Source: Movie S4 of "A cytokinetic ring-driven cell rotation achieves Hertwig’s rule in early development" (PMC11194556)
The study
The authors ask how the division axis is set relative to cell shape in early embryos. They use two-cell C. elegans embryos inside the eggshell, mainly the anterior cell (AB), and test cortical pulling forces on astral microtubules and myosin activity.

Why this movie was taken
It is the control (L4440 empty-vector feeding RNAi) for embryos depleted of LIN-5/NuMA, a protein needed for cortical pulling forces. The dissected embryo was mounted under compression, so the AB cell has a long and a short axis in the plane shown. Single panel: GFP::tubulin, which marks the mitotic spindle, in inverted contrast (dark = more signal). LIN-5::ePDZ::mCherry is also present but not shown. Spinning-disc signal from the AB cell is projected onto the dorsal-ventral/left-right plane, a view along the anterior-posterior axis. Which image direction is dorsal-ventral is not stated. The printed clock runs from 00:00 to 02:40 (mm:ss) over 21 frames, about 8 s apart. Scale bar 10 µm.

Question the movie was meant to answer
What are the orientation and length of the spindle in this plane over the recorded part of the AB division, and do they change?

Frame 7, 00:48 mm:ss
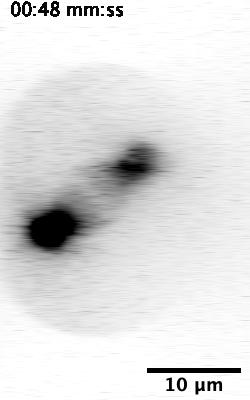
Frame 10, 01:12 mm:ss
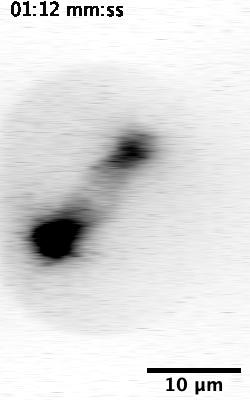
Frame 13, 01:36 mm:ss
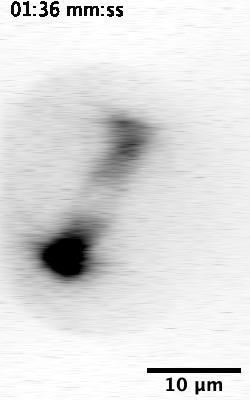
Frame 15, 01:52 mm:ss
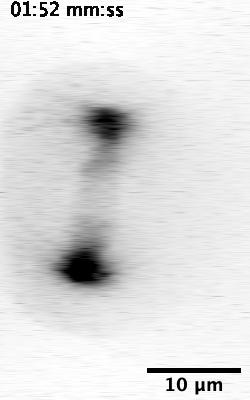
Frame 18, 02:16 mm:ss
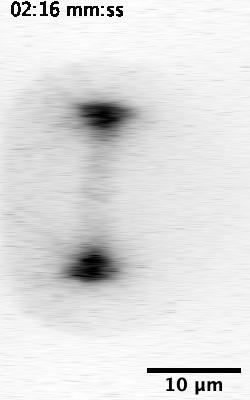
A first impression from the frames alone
The outer part of the pole points along the long axis before the half-spindle turns, giving a bent spindle. At 01:28-01:36 the outer tubulin cap of the farther pole sits to the long-axis side of the slanted half-spindle, making a hook. At 01:44-02:00 the compact pole has moved over while the half-spindle below it still slants the old way, and the bend then straightens by 02:08. The notes report the later bend, but the earlier offset cap suggests the aster side starts reorienting first. This fits torque entering through the aster and a compliant joint between the centrosome and half-spindle. It would argue against the spindle turning as a rigid rod carried by uniform flow.

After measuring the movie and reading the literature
Hooked spindle pole: mostly a flattening centrosome
While the dividing cell's spindle turns, one pole looks hooked, most likely because its tubulin is spreading into a plate across the spindle tip; a small true bend early in the turn is not ruled out, but these movies do not show that the pole turns first.

In this control embryo the AB spindle turns from about 50 to 85 degrees from the short axis between frames 10 and 17 while lengthening from 12 to 16 um. The first reader saw a hook at the farther pole and proposed that the aster side turns first through a soft joint.

Part of this is in the pixels. At frames 13 and 14 the cap lies 0.2-0.4 um to the long-axis side of the half-spindle line, though not at frames 15-16 by that measure, and the pole's axis swings from along the half-spindle to across it. A lagging half-spindle at frames 12-16 is not confirmed: the fit gives a lag at 11-12 and the reverse at 13-16, and row centroids disagree with it in sign at three frames.

The cap is best explained by a pole changing shape. It ends as a plate about 5 um wide and 2 um thick across the spindle. In one nmy-2(ts) embryo, which turns slowly, the near pole makes the same sweep from oblique to perpendicular while thinning, so the sweep does not need a fast turn. A simulated straight spindle with a part-focus, part-plate pole gives similar slopes at frames 13-15, and with strong blur a similar sweep. The fit is imperfect: the simulated pole is too small, weaker blur removes the sweep, and frame 12 lies outside the straight range. Scan motion is too small.

Other movies speak partly against a rigid rod. A hook or oblique pole appears in 3 of 4 other turning embryos (S2, S6, S9 left), and a half-spindle lag of about 3-17 degrees near the start of the turn in 3 of 4 (S2, S7, S6), with mixed signs in S9 left. These lags only modestly exceed pre-turn scatter, and in S7 the lag begins while the spindle moves away from the long axis. I did not test the fit on a simulated bend. A small early bend is therefore possible, at about one in five.

No centriole, PCM or chromosome marker was imaged, so that the plate is the centrosome, and what drives it, are inferred. The source paper tracks only pole positions and argues for whole-cell rotation; its Fig. 2 shows plate-like poles without comment. Flattening and force-driven deformation of C. elegans centrosomes in late mitosis are established in other cells. What remains is a new setting for a known change, plus an unproven hint of bending.

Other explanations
1. True bend early in the turn, half-spindle lagging the poles (about 20%, with any cause, including aster torque). For: lag in 3 of 4 other turning embryos and at frames 11-12 here; in S2 and S7 the lag keeps its sign with assumed blur of 0.6 or 1.4 um. Against: pre-turn scatter is -6 to +7 (S2, frames 2-10) and -7 to +2 (S7, frames 2-7); in S7 the lag starts while the spindle is moving away from the long axis, so it need not belong to the turn; it reverses here at frames 13-16; S9 left has mixed signs. In S6 horizontal blur from the bright pole would itself flatten the near half (inference).
2. Brief true tilt of the plate relative to its half-spindle (about 8%). For: oblique axes at frames 12-13, S2 frames 15-17 and S9 left frame 13. Against: mixed or round poles give ill-defined axes; the sweep also occurs in slowly turning nmy-2(ts).
3. Scan shear as the main cause (under 4%). At most 15 px per 8 s over 4 of 26 slices gives about 3.5 deg (inference); simulated scans in either direction change the axis by a few degrees.
4. Axial blur and dimming without any plate (about 4%). Straight models with no plate never give the negative cap slopes seen at frames 13-16.

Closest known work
Nearest: PMC13643532 (opened): in the 1-cell C. elegans embryo the posterior centrosome flattens in telophase through microtubule pulling. Same flattening; it uses SPD-5 in a different cell with no turning spindle.
PMC7147112 (opened): PCM weakens at anaphase onset and is deformed and fractured by microtubule forces; one-cell embryos.
PMC5829501 (opened): cortically directed forces elongate PCM; nocodazole rounds it.
PMC6684319 (opened): PCM ruptures into packets under cortical pulling in ABp of the 4-cell embryo.
PMC6803361 (opened): rotational cortical flow in compressed one-cell embryos; passages read do not treat pole shape.
PMC11194556 (source, opened): the turn itself.
Left as new: only the tubulin plate forming at AB poles during this turn, and a possible small early bend; no paper on either appeared in the searches.

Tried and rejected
Free against fixed half-spindle angle: rms falls 10.87 to 10.55 (frame 13) and 10.85 to 10.28 (frame 15); a non-round pole helps more, 12.48 to 10.87 and 14.04 to 10.85. Positive control: an imposed 25 deg plate tilt was recovered with the right sign and size (-61, +68 against about -84); an imposed half-spindle bend was not simulated, so sensitivity to a bend is not shown.
Dropped from my first version: that S6 shows rigid turning at its fastest. Its frames 23-26 come after most of the turn, and frame 22 looks hooked. S6 midzone slopes at frames 21-22 rest on low contrast. S9 left fit at frame 10, S3 fits, S2 frames 1 and 19-20 are unstable and not used. Pole axes in S2 and S7 change by tens of degrees with assumed blur.

